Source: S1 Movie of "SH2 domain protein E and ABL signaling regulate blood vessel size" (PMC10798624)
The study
The authors make zebrafish mutants in she (SH2 domain protein E), a gene expressed in the endothelial cells that line blood vessels, and ask what it and Abl kinase signalling do in vessel development.

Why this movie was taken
It is the wild-type control for a matching movie of she mutants. It shows the tail region of a live wild-type sibling at 4 days post-fertilization, from a cross of two she ci26 heterozygotes; at this age siblings may have been sorted by appearance, so the fish could carry one mutant copy. Green is kdrl:GFP, which marks vascular endothelial cells. Red is gata1:dsRed, a reporter generally used to mark red blood cells. Confocal microscopy, one panel with the two colours merged, 240 frames. The frame interval, total duration and scale are not given, and there is no printed clock or scale bar. No drug treatment or injection is mentioned.

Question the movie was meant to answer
What do the red-labelled cells do in the tail vessels of a wild-type sibling at this age, and does this change during the recording?

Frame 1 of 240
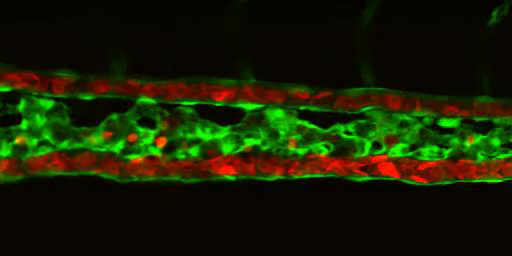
The tail circulation here is a loop lined by kdrl:GFP endothelium: the caudal artery carries blood tailward beneath the notochord, and the caudal vein returns it toward the heart along the ventral side. Between them lies a honeycomb of venous endothelium, the caudal vein plexus, which in zebrafish larvae of this age houses the caudal hematopoietic tissue, where blood stem and progenitor cells lodge and expand. Heartbeats normally drive red cells through the artery in pulses and back through the vein more smoothly.

In this wild-type sibling, both main vessels are open and filled with gata1:dsRed cells, held within continuous thin endothelial walls with no labelled cells visible outside the vascular bed. The signal merges into streaked, blocky masses, as expected if cells move during scanning, although dense packing would look similar and one frame cannot establish flow. A few compact, rounded gata1:dsRed cells sit singly among the plexus endothelium; they may be erythroid cells developing in the niche or red cells in slow side channels. The intersegmental vessels rising dorsally are faint, probably because they lie mostly outside the focal plane, so their perfusion can't be judged.

The control asks whether red cells keep circulating within intact vessels, the baseline against which she mutants are compared.

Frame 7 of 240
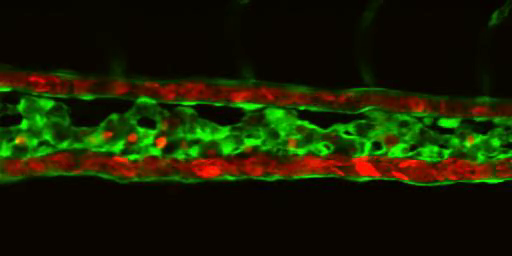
Red cells are circulating: blood runs in opposite directions through the two main vessels, which settles the question frame 1 left open. In the caudal artery, gata1:dsRed cells move tailward, and one ring-like cell can be followed all the way. In the vein, a large bright mass, probably a cell or small group, travels headward over a similar distance. Each step is less than a cell length and shapes largely persist, so dense packing probably explains much of the merged signal I had linked to motion during scanning.

Both streams lose a little under a fifth of their pace over these six frames, with no surge and no halt. This may be flow running down after a heartbeat, but the interval may also be shorter than one beat, so it can't show rhythm.

The rounded gata1:dsRed cells in the plexus stay put while blood passes beside them. They are therefore outside the main stream, probably retained in the hematopoietic niche or held in poorly perfused channels. The endothelial walls remain continuous, with no labelled cells escaping.

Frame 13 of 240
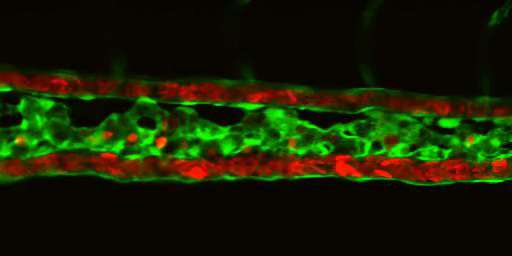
A surge is beginning in the caudal artery, the first sign of pulsatile pumping. gata1:dsRed cells keep moving tailward at their slow pace for about three frames, then lengthen their strides until they move more than half again as fast. Cells well apart along the artery speed up together and cover almost the same distance, as expected when pressure from a heartbeat reaches the whole stretch almost at once. One upswing can't show rhythm.

The vein does not yet respond; its cells hold a slow headward pace. Flow there is also less uniform. A large bright mass spanning much of the lumen moves about as far as the arterial cells, while a rounded one farther headward, low against the ventral wall, covers about two-thirds of that distance, so the gap between them narrows. Drag near the endothelium probably slows it, although brief adhesion or a local widening could do the same. The larger mass also changes outline, which suggests deformable cells shearing past one another rather than a rigid clot.

The plexus cells stay in place, including a dim round one between endothelial strands, and no labelled cell leaves the vessels.

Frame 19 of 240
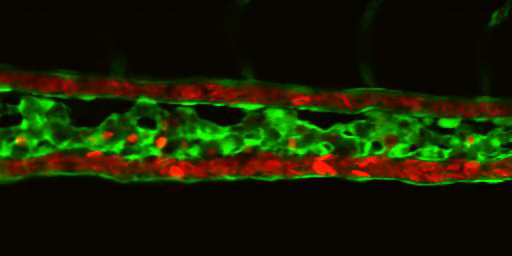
The arterial surge reaches its peak, and the caudal artery now clearly outpaces the venous return. gata1:dsRed cells in the artery lengthen their steps to nearly three times the earlier slow pace, then hold long, even ones, finishing more than twice as far along as the large venous mass. Pressure from a heartbeat is the probable driver, but one acceleration doesn't establish a rhythm.

The vein responds too, only more gently: its stream quickens by nearly half over the same frames, starting a few frames after the artery. The pulse is probably weakened by elastic walls and the small vessels it crosses, although pressure could also pass directly from the neighbouring artery.

The rounded cell near the ventral wall keeps pace with the large mass, so its earlier lag was temporary, which weakens steady wall drag as the sole cause. A flattened cell against the dorsal endothelium travels less far, and the upper part of the mass trails the lower, which supports separate cells shearing past one another.

The plexus cells remain in place and no labelled cells escape.

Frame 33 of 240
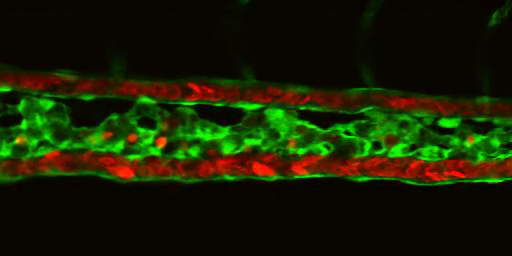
The arterial surge is now fading, which strengthens the case for a heartbeat pulse. A ring-like gata1:dsRed cell in the caudal artery begins with its longest step and shortens its stride before passing out of the plexus region in focus. A slanted pair farther headward takes over as a marker and slows further, until it moves little faster than the venous blood. This is one rise and fall; a repeat is needed to show rhythm.

The vein holds its own faster pace much longer. The large venous cell or group advances almost steadily at this raised speed, and the stream as a whole slackens by about a fifth only toward the end. A broad, late, shallow response is what a damped pulse would look like.

The flattened cell along the vein's dorsal endothelium covers only about two-thirds of the large mass's distance, consistent with drag at the wall. Just tailward, two cells close up into a chevron whose tip leads downstream, as faster flow in mid-lumen could produce.

The plexus cells remain in place beside this moving blood, and no labelled cells escape.

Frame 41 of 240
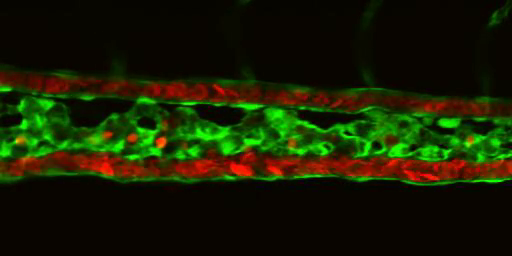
The caudal artery has settled into its slow phase: the slanted gata1:dsRed pair now advances tailward in small, shortening steps and covers about the same distance as the large venous mass covers headward. The surge has therefore decayed to a baseline rather than to a halt. Elastic recoil of the arterial wall between beats probably sustains this forward flow, but no second surge has appeared, so the pulse interpretation remains provisional.

Venous blood slows as well, losing about a quarter of its pace, so the vein falls with the artery as it earlier rose after it. Its flow stays mildly sheared. A bright cell low in the lumen farther headward goes nearly as far as the large mass, while the cell just behind the mass travels about a fifth farther and gains on it. That trailing cell is what remains of the chevron, whose upper limb has faded; its two cells probably slid apart or one left focus, so the chevron was a passing alignment.

The plexus cells have not moved, and all labelled cells stay within the vascular bed.

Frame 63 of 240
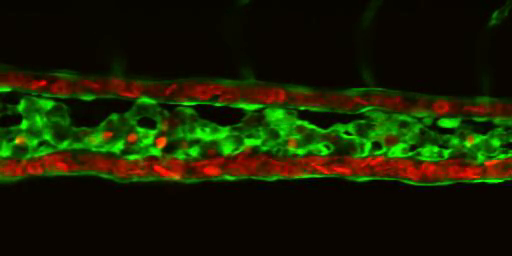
A second pulse has now passed through the caudal artery, the repeat the heartbeat reading lacked. gata1:dsRed cells leave the slow phase with lengthening strides, peak at roughly three times their starting pace near frame 50, then slow again: late in the interval, an elongated cell toward the head and a ring-like cell near the tail end both shorten their steps. Two rises and falls suggest periodic driving by the heart, with forward flow sustained between beats.

The vein responds again. Its large cell or group moves slowly at first, then gains more than half again in pace, peaking about six frames after the artery and far more gently, and eases only a little as arterial flow wanes. The pulse is therefore probably damped and delayed on its way to the vein. This group also becomes longer and more slanted as it draws ahead of the trailing cell, consistent with shear.

The plexus cells stay put, and no labelled cells escape.

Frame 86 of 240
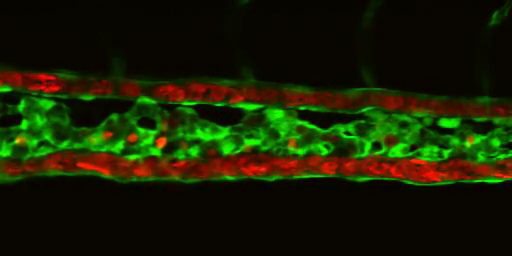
A third pulse passes its peak in the caudal artery, so the heart now looks like a regular driver of this flow. A flattened gata1:dsRed cell against the artery's ventral wall slows through the first half of the interval until it moves little faster than the venous blood. From about frame 77 its strides lengthen to roughly three times that pace, and a cell much farther tailward speeds up with it, as expected when pressure reaches the whole stretch almost at once. Flow peaks near frame 83, about thirty-three frames after the second peak, which itself followed the first by about as many. A bright cluster of red cells arrives from the head end with the surge.

The vein follows the same cycle in weaker form. The slanted venous cell and the one trailing it slow until about frame 76, and then the whole venous stream quickens by about three-quarters by the end, its peak some three frames behind the artery's.

The plexus cells stay put beside this flow, consistent with retention in the niche, and no labelled cells escape.

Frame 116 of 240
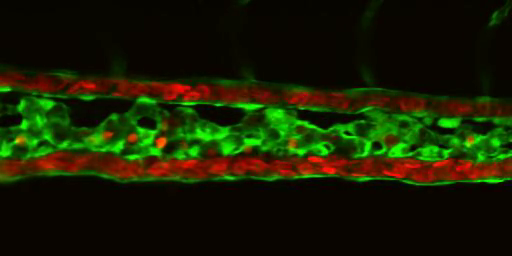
The heart's third pulse runs down in the caudal artery, and a fourth rises to its peak by the end of the interval. The bright gata1:dsRed cluster that arrived with the third pulse begins with long strides tailward and slows steadily to less than a third of that pace near frame 107, no faster than the venous blood. It then more than triples its stride, and a cell trailing it from the head end speeds up too. The peaks recur about every thirty-three frames, which is good support for a regular heartbeat, though without a frame interval no rate can be given.

The vein keeps the same rhythm. Its stream slackens by over two-fifths until about frame 109, then quickens by more than half, two to three frames behind the artery. The slanted cell leaves the field before this upswing. Venous flow varies far less than arterial flow and never stops.

The plexus cells hold position through this further pulse, and no labelled cells escape.

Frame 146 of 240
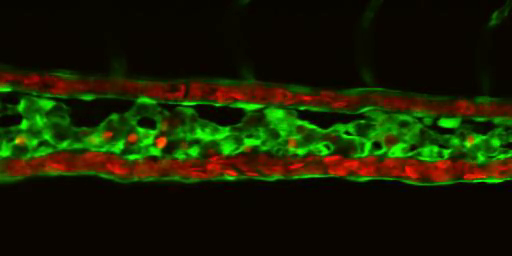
The heart's fourth pulse runs down in the caudal artery, again with no halt, and a fifth upswing begins. gata1:dsRed cells spaced along the artery start with their longest strides; a bright cell arriving from the head end slows to less than half its opening pace, near that of the venous blood. From about frame 142 the arterial strides lengthen again and have roughly doubled by the end.

The vein follows. Its stream peaks near frame 119, about three frames after the artery, then slows by over two-fifths to a low near frame 142 without stopping. It is still sheared: a broad group filling much of the lumen gains slowly on a cell hugging the ventral endothelium. Many venous cells now appear as thin streaks aligned with flow. Zebrafish red cells are flattened, nucleated ovals, so these are probably cells seen edge-on, perhaps also stretched by shear.

The plexus cells have stayed put through every pulse so far, and no labelled cells escape.

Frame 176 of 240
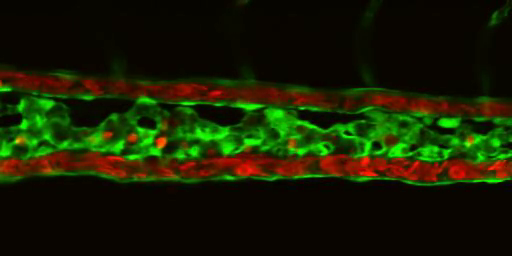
The heart's fifth pulse peaks in the caudal artery near frame 150, on schedule, and then runs down. gata1:dsRed cells take long strides early, then drop to about a third of the peak pace: a slanted cell near the head end and a bright streak farther tailward shorten their steps together, until they move little faster than venous blood. Their last steps lengthen slightly, the likely start of a sixth upswing.

Venous blood surges as well, by about a half over its opening pace to a peak near frame 154, then slows to just over half that peak. Broad, rounded cells from the tail replace many thin streaks, probably flattened red cells now seen face-on.

At the vein's dorsal endothelium, beside the plexus, one gata1:dsRed cell is caught. A flattened cell slides headward along this wall with the stream, and by about frame 167 a compact cell, probably the same one rounded up, has almost stopped there while other blood keeps passing. Adhesion to the endothelium or snagging on its edge could hold it.

The plexus cells remain lodged in place, and no labelled cells escape.

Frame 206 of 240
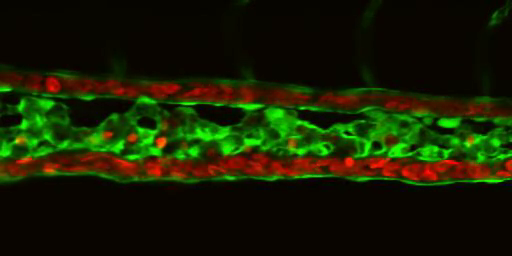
The sixth pulse rises in the caudal artery, peaks near frame 183 and runs down to the slow phase by the end. A bright gata1:dsRed cell in the artery, traceable once the surge is under way, halves its stride as it moves tailward, and a ring-like cell arriving later also slows. The vein answers a few frames later: its cells start slowly, quicken by about three-quarters to a broad peak around frames 185 to 190, then ease back. Cells along the whole venous stretch do this, which favours a damped pulse over local drag or crowding.

The compact gata1:dsRed cell at the vein's dorsal endothelium stays nearly caught. It creeps headward over only about a sixth of the distance travelled by passing cells, fastest while the venous pulse goes by and then almost stopping again. Passing blood therefore probably pushes it along against a weak hold, as in transient adhesion or rolling; lodging at a plexus opening would look similar.

Other plexus cells stay lodged, and no labelled cells escape.

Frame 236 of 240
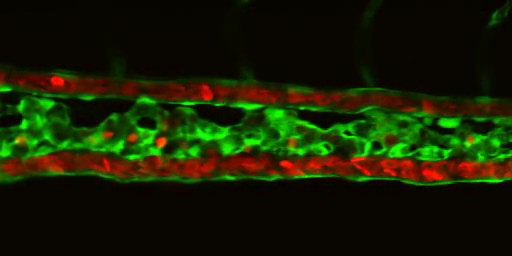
The heart drives a seventh pulse through the caudal artery, peaking near frame 216, about thirty-three frames after the sixth. A ring-like gata1:dsRed cell near the head end takes one short step, more than doubles its stride, then slows progressively. A brighter cell entering behind it slows too. The vein answers about three frames later, quickening by over four-fifths to a peak near frame 219 before easing, again a damped, delayed copy of the arterial pulse.

The cell nearly caught at the vein's dorsal endothelium comes free in stages. It speeds up with the pulse while skirting the mouth of a plexus opening, then catches on the next strand of endothelium, where it almost stops around frames 224 to 228 and is drawn out from the wall into the lumen. By frame 230 it has peeled away and travels about as fast as its neighbours. A second catch, with the cell stretched from the wall, fits weak, reversible adhesion better than simple lodging.

The plexus cells remain lodged and no labelled cells escape, so this sibling shows sustained, pulsatile circulation with no lasting change near the recording's end.

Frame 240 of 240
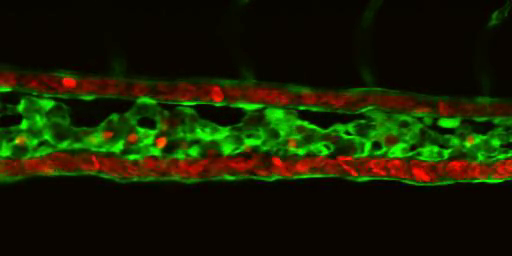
The caudal artery is in the slow phase after the seventh pulse. Well-spaced gata1:dsRed cells move tailward in short, nearly even steps, covering little more ground than most venous cells cover headward. Elastic recoil of the arterial wall probably maintains this flow. No eighth upswing appears before the recording ends, although it would have been due about now.

One cell near the tail end of the artery travels roughly a third farther than those closer to the head, and the blood around it is faster too. The artery narrows slightly there, so blood probably speeds up through the smaller lumen, although the focal plane may also cut nearer the fast centre of the stream.

In the vein, cells low in the lumen and slanted, edge-on cells advance steadily, with one bright cell a little slower, so mild shear persists. The plexus cells remain lodged, and no labelled cells escape. Over the whole recording, this sibling's red cells keep circulating, pulsing in the artery and returning more smoothly through intact vessels, with no lasting change.

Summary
The heart drives red cells tailward through the caudal artery, and the caudal vein returns them headward, both lined by kdrl:GFP endothelium. Opposed flow is clear by frame 7. gata1:dsRed cells in the artery surge and slow seven times: the first surge begins near frame 10, and peaks fall near frames 18, 50, 83, 116, 150, 183 and 216, about thirty-three frames apart. At each peak arterial cells move about three times as fast as between surges, when they slow to about the venous pace but never stop, probably sustained by elastic recoil of the arterial wall. The vein pulses with every beat too, but gently, quickening by half to nine-tenths and peaking about three to six frames after the artery. Venous cells also shear mildly past one another. Between the vessels, single gata1:dsRed cells stay lodged in the venous plexus from frame 1 to 240. One cell was nearly caught at the vein's dorsal endothelium from about frame 167, crept along it, and came free by about 230. No interval is given, so time is in frames and no heart rate follows.

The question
In this wild-type sibling, red cells circulate continuously through open artery and vein and stay inside the vascular bed, while a few gata1:dsRed cells remain in the plexus. Flow varies with each pulse but shows no lasting change. The movie answers this clearly for one short recording: frames 1–13 show the opposed streams and the first upswing, 13–63 the first two pulses, 63–236 five more, and 236–240 continued flow. It is only partial for the tail as a whole, because the intersegmental vessels are largely out of focus and slow leakage could be missed. In the matching mutant movie, red cells cover about a sixth as much ground per frame in the artery and under a tenth in the vein, but that is one fish each with unstated frame intervals. This movie alone shows nothing about she or Abl, and the sibling may be heterozygous.

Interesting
1. Lodged plexus cells keep their places through all seven pulses. They may be erythroid cells held in the hematopoietic niche, or red cells in poorly perfused channels. Retention is certain here; identity is not. Photoconverting them and following them for hours, with a tracer in the blood to map perfusion, would distinguish these.

2. One cell stops at the vein's dorsal wall, creeps at about a sixth of the stream's speed, catches again beyond a plexus opening and then rejoins the flow (about 167–230). It probably arrived with the stream, which favours weak adhesion over release from the niche. The catch and release are fairly sure, the cause is not. Fast three-dimensional imaging would confirm its origin, and blocking adhesion molecules would test binding.

3. The pulse is strong in the artery but weak and late in the vein, suggesting that elastic walls and the intervening bed damp it, though pressure could also pass directly between the neighbouring vessels. I am confident of the rhythm and of the venous delay, less of its cause. Velocity traces recorded with the heartbeat at a known frame rate, in the vein and along the vessels joining it to the artery, would test this.

